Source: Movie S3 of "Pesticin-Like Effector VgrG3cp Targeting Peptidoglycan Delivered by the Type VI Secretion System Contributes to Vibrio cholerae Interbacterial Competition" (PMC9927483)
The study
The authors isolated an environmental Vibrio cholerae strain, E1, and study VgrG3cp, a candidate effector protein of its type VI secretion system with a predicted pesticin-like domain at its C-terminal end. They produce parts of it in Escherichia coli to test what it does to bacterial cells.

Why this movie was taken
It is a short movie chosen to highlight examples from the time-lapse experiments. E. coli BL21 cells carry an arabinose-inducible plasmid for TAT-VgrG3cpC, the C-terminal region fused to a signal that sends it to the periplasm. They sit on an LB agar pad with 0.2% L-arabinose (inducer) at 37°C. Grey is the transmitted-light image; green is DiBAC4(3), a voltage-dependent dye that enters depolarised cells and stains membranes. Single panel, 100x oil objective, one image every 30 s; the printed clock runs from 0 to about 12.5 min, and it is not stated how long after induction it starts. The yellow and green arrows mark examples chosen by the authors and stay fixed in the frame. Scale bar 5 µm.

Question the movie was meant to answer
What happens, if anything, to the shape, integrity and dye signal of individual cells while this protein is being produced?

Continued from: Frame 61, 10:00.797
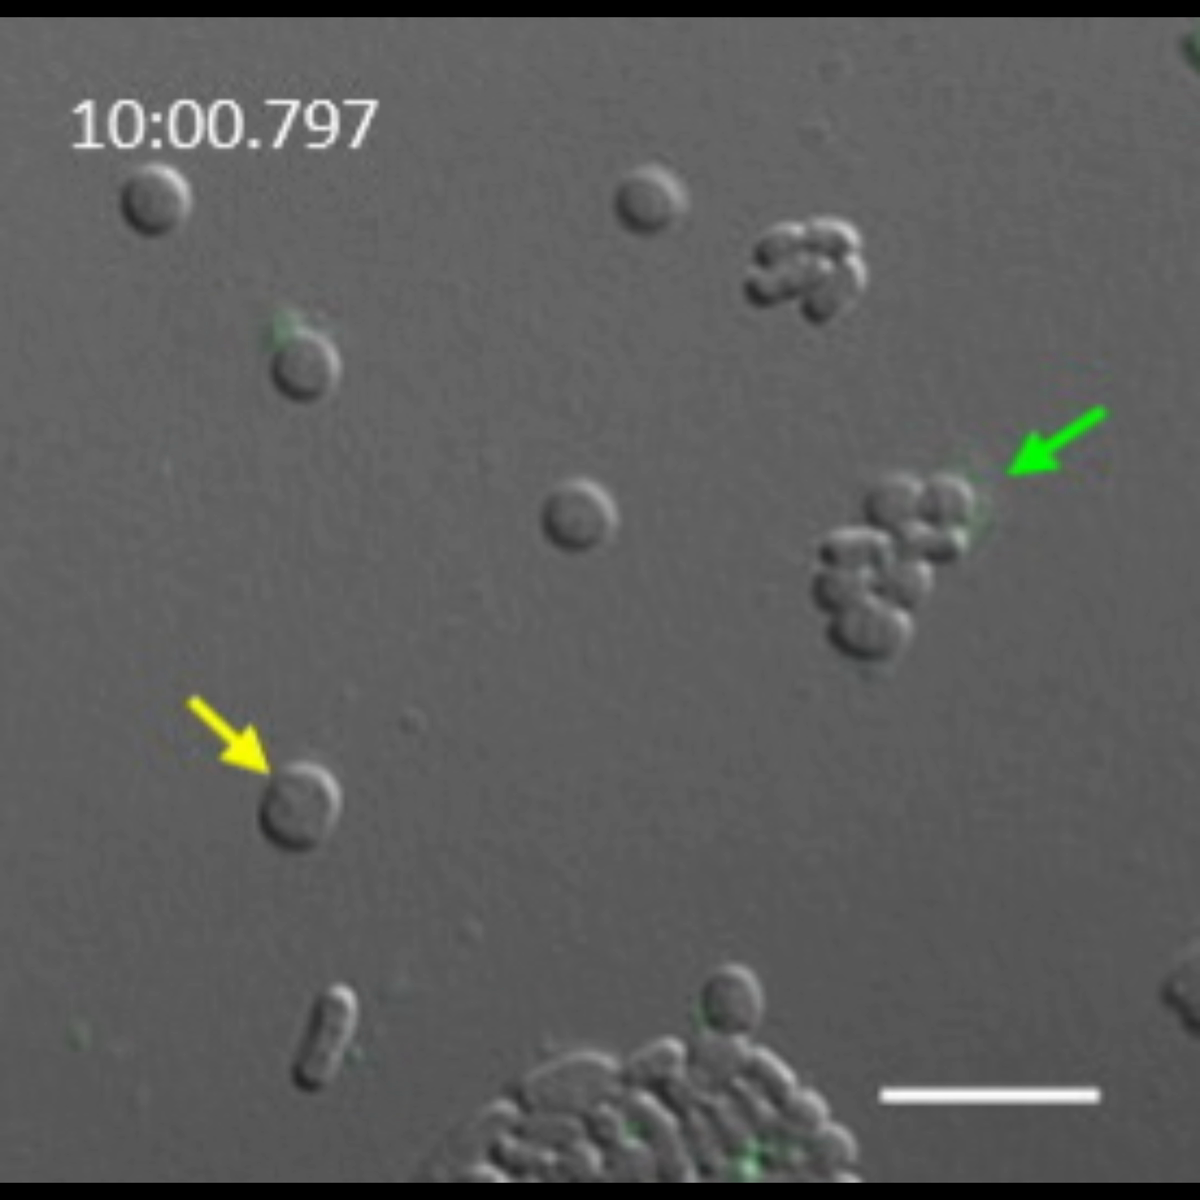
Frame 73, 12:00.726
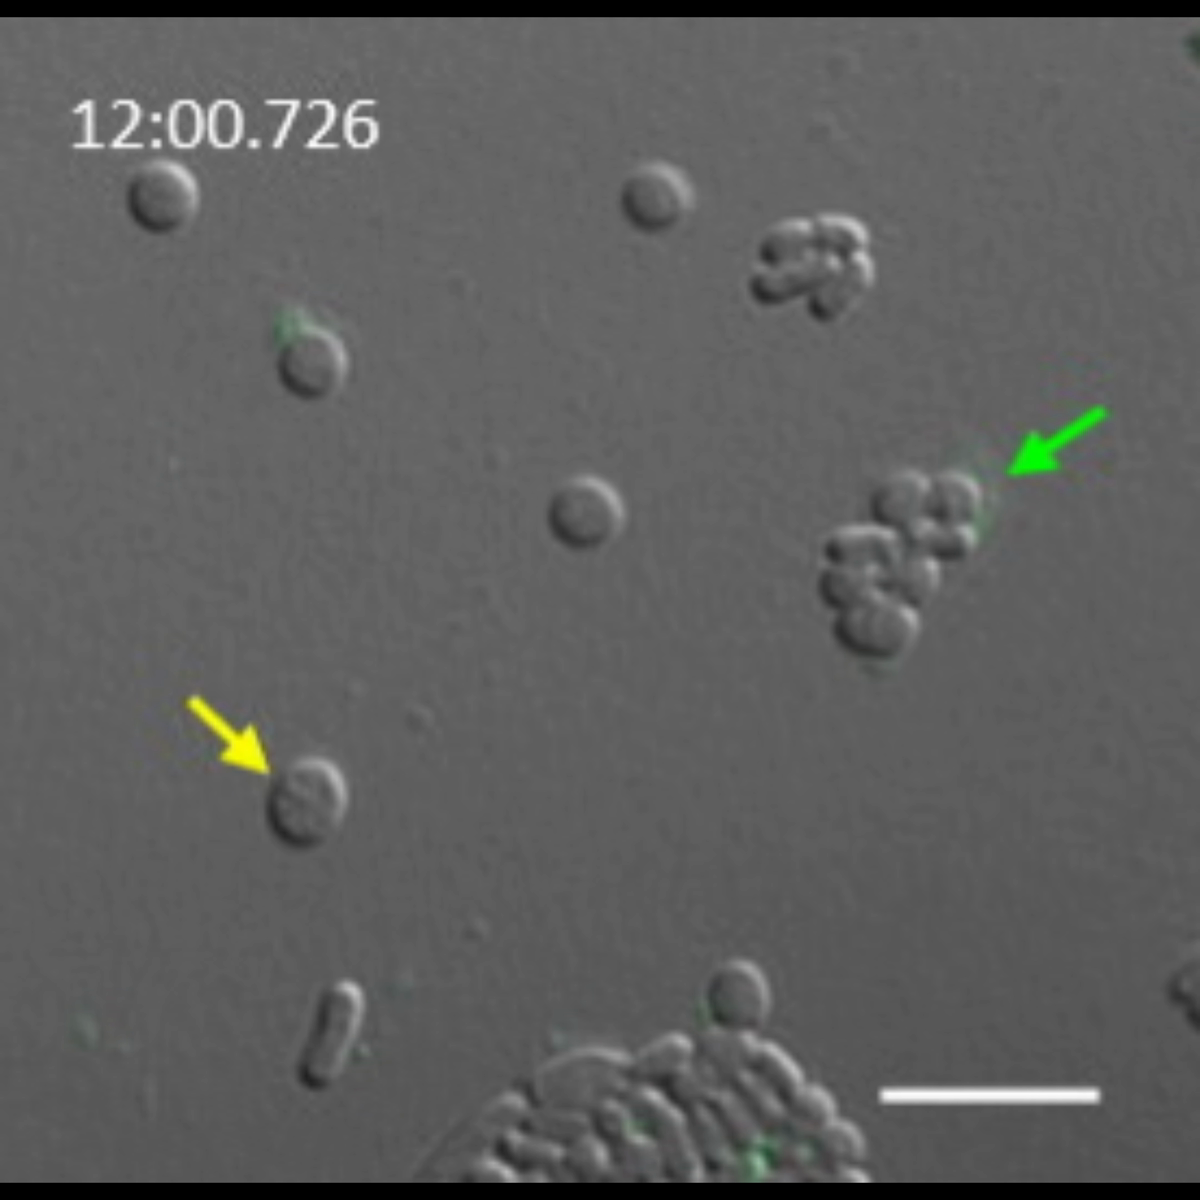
The yellow-arrow cell has reached a plateau: its shape loss has stopped, but neither lysis nor depolarisation has followed. It keeps the slightly oval outline it reached two minutes ago and stays dark for DiBAC4(3). Its envelope therefore still holds whatever turgor remains, whether through the membranes alone or with residual peptidoglycan. Its interior looks mottled at times, but this comes and goes, so it is not clear evidence of cytoplasmic change. Growth goes on in both shapes: three isolated spheres are now about 4–5% wider than at clock zero, and the slender rod about 10% longer at constant width. The difference is direction, because the rod extends along one axis while the spheres expand in all. The surviving neighbours near the green arrow remain intact, and the stained remnant there has kept roughly the same signal since the pair burst.

The stained patch beside one sphere persists without spreading into it. It resembles the haze left by the lysed pair, so it may be the remnant of a neighbour that burst before the clock began. This movie holds no control, but in the companion movie of the D867A variant cells stay rods or become short ovoids over three hours and are not seen swelling into spheres or bursting like this. That favours the intact domain as the cause of both outcomes here. Some D867A cells are strongly stained from the start, so dye entry alone is not specific to it.

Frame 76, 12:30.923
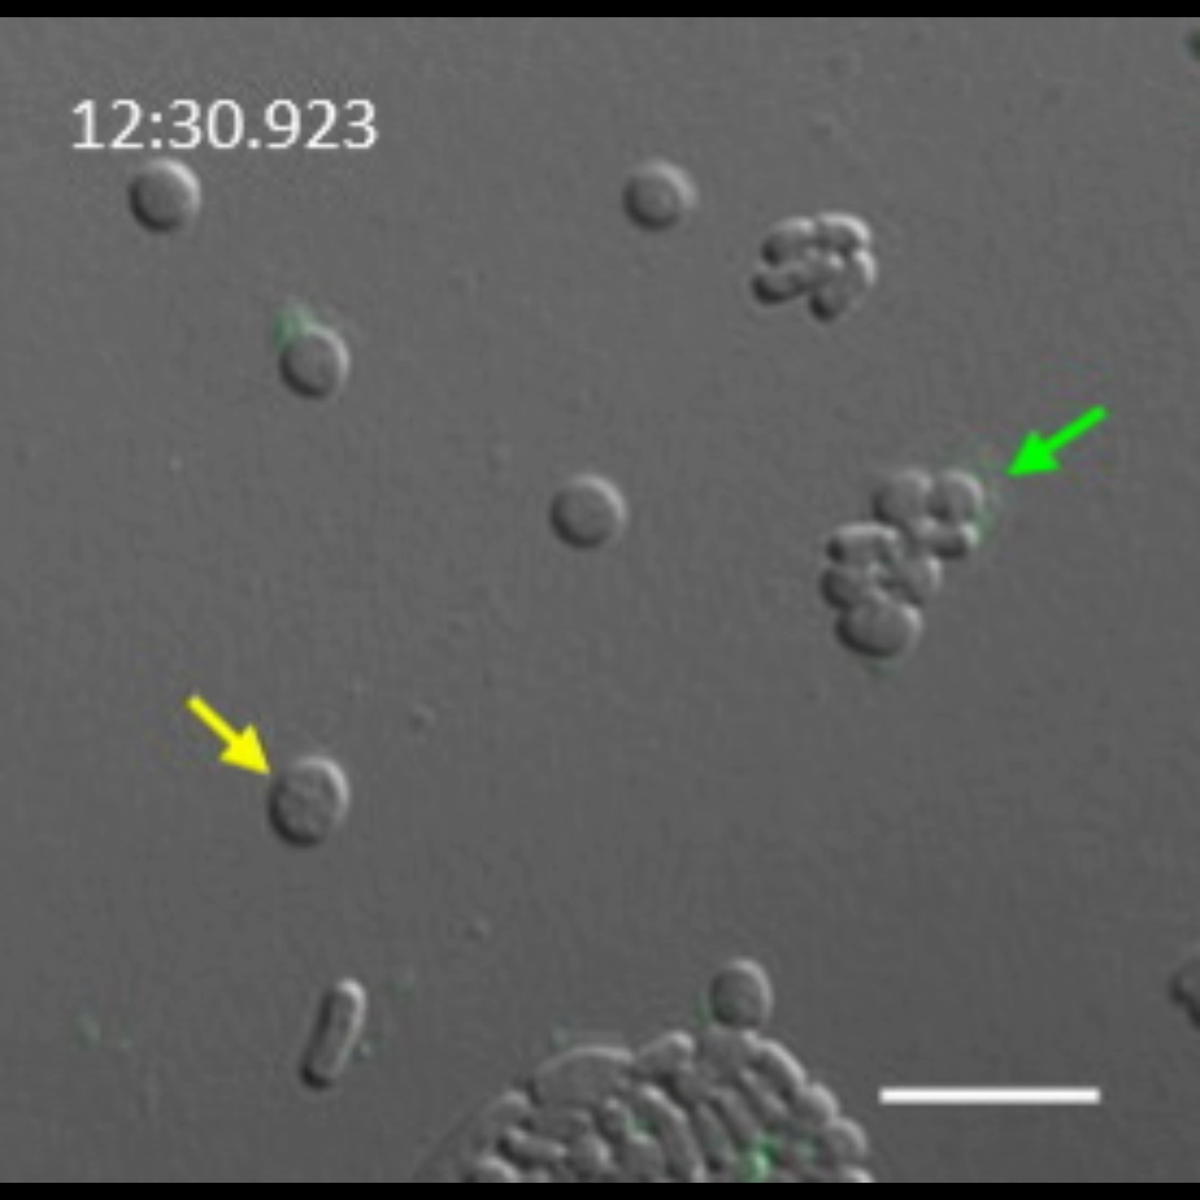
The cells did not visibly change in this last half minute. The yellow-arrow cell and the isolated spheres keep their outlines and stay dark for DiBAC4(3), and the stained patch beside one sphere still does not spread into it. The yellow-arrow cell has now held its rounded form for about two and a half minutes, so its inner membrane probably remains sealed and energised. Thirty quiet seconds say little about its fate, since the green-arrow pair swelled for some seven minutes without staining and then disappeared between two images.

Outcomes differ between neighbours on the same pad: one rod rounded, a pair burst, the slender rod went on lengthening as a rod, and the packed colony still holds many elongated cells, a few with stained spots. Susceptibility therefore varies, perhaps with protein level, export or growth rate. Gradual rounding without dye entry, alongside occasional abrupt lysis, fits wall damage better than primary membrane depolarisation.

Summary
*E. coli* keeps its rod shape because a peptidoglycan mesh restrains turgor. VgrG3cpC, sent to the periplasm, is predicted to cut that mesh. DiBAC4(3) reports cells that have lost membrane potential. At clock zero spheres and rods already coexisted, mostly unstained. The yellow-arrow rod lost its waist and broadened by 04:00, was notched at one end under a faint dome at 06:00, was almost as wide as long at 08:00, and became a smooth, slightly oval near-sphere by 10:00. It held that form, dark, to 12:30. The green-arrow pair swelled and lost relief from the first minutes, was palest at 07:00 and had lysed by 07:30, leaving weakly stained remnants. A broad cell at the edge of the packed colony filled out from a stepped to a domed outline. Three isolated spheres widened by about 4–5%, and the slender rod lengthened by about 11% without widening. The simplest reading is a failing wall that deforms under turgor and sometimes ruptures, with loss of membrane potential coming later or not at all.

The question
The movie answers this partly. It shows clearly that a rod can become nearly spherical within about ten minutes without lysis or dye staining (00:00, 04:00, 08:00 and 10:00), and stay so to the end (12:30). It also shows slow swelling and then lysis of an unstained pair, with weak dye signal on the remnants (00:00, 04:00 and 07:00 against 07:30). Depolarisation shorter than 30 s before lysis would be missed. Alone, the movie cannot show that VgrG3cpC is the cause or how common each outcome is: the examples were selected and some cells had rounded before the clock began. The companion movie of the D867A variant helps: over three hours its cells stay rods or short ovoids, with no comparable swelling into spheres or bursting, so the intact domain is the likely cause. Some of those cells are strongly stained from the start, so the dye signal alone is not specific to it.

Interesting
1. The rounded cells are still growing. Over 12.5 minutes, a 4–5% gain in diameter implies roughly 12–17% more volume in three spheres, similar to the slender rod, although no osmotic protectant is mentioned. The wall damage seems to take away the direction of growth rather than growth itself. The outer membrane is known to bear load (PMC10469335) and may hold the spheres, with or without residual peptidoglycan. The growth is measured but small; the support is a guess. Fluorescent D-amino acid labelling and osmotic downshift would test it.

2. Both members of the green-arrow pair disappeared within the same 30 s, while touching neighbours survived. They may have been one dividing cell with an open septum. In the longer companion movie with the same protein, a pale, two-lobed object likewise stained strongly as a whole between two consecutive images. I am moderately sure the pair failed together, but not that they were connected. Photobleaching cytoplasmic GFP in one half of similar pairs would show whether they share cytoplasm, and faster imaging would time each rupture.

3. The yellow-arrow cell's notch was spanned, around 06:00 to 07:00, by a faint dome about a quarter of a micrometre high, and filled in by about 09:00. The outer envelope probably parted from the cell body there, making a temporary periplasmic pocket or bleb that the cell later filled. The dome is visible in this one cell; which layers form it is uncertain. Separate inner- and outer-membrane markers with a wall label would settle it.

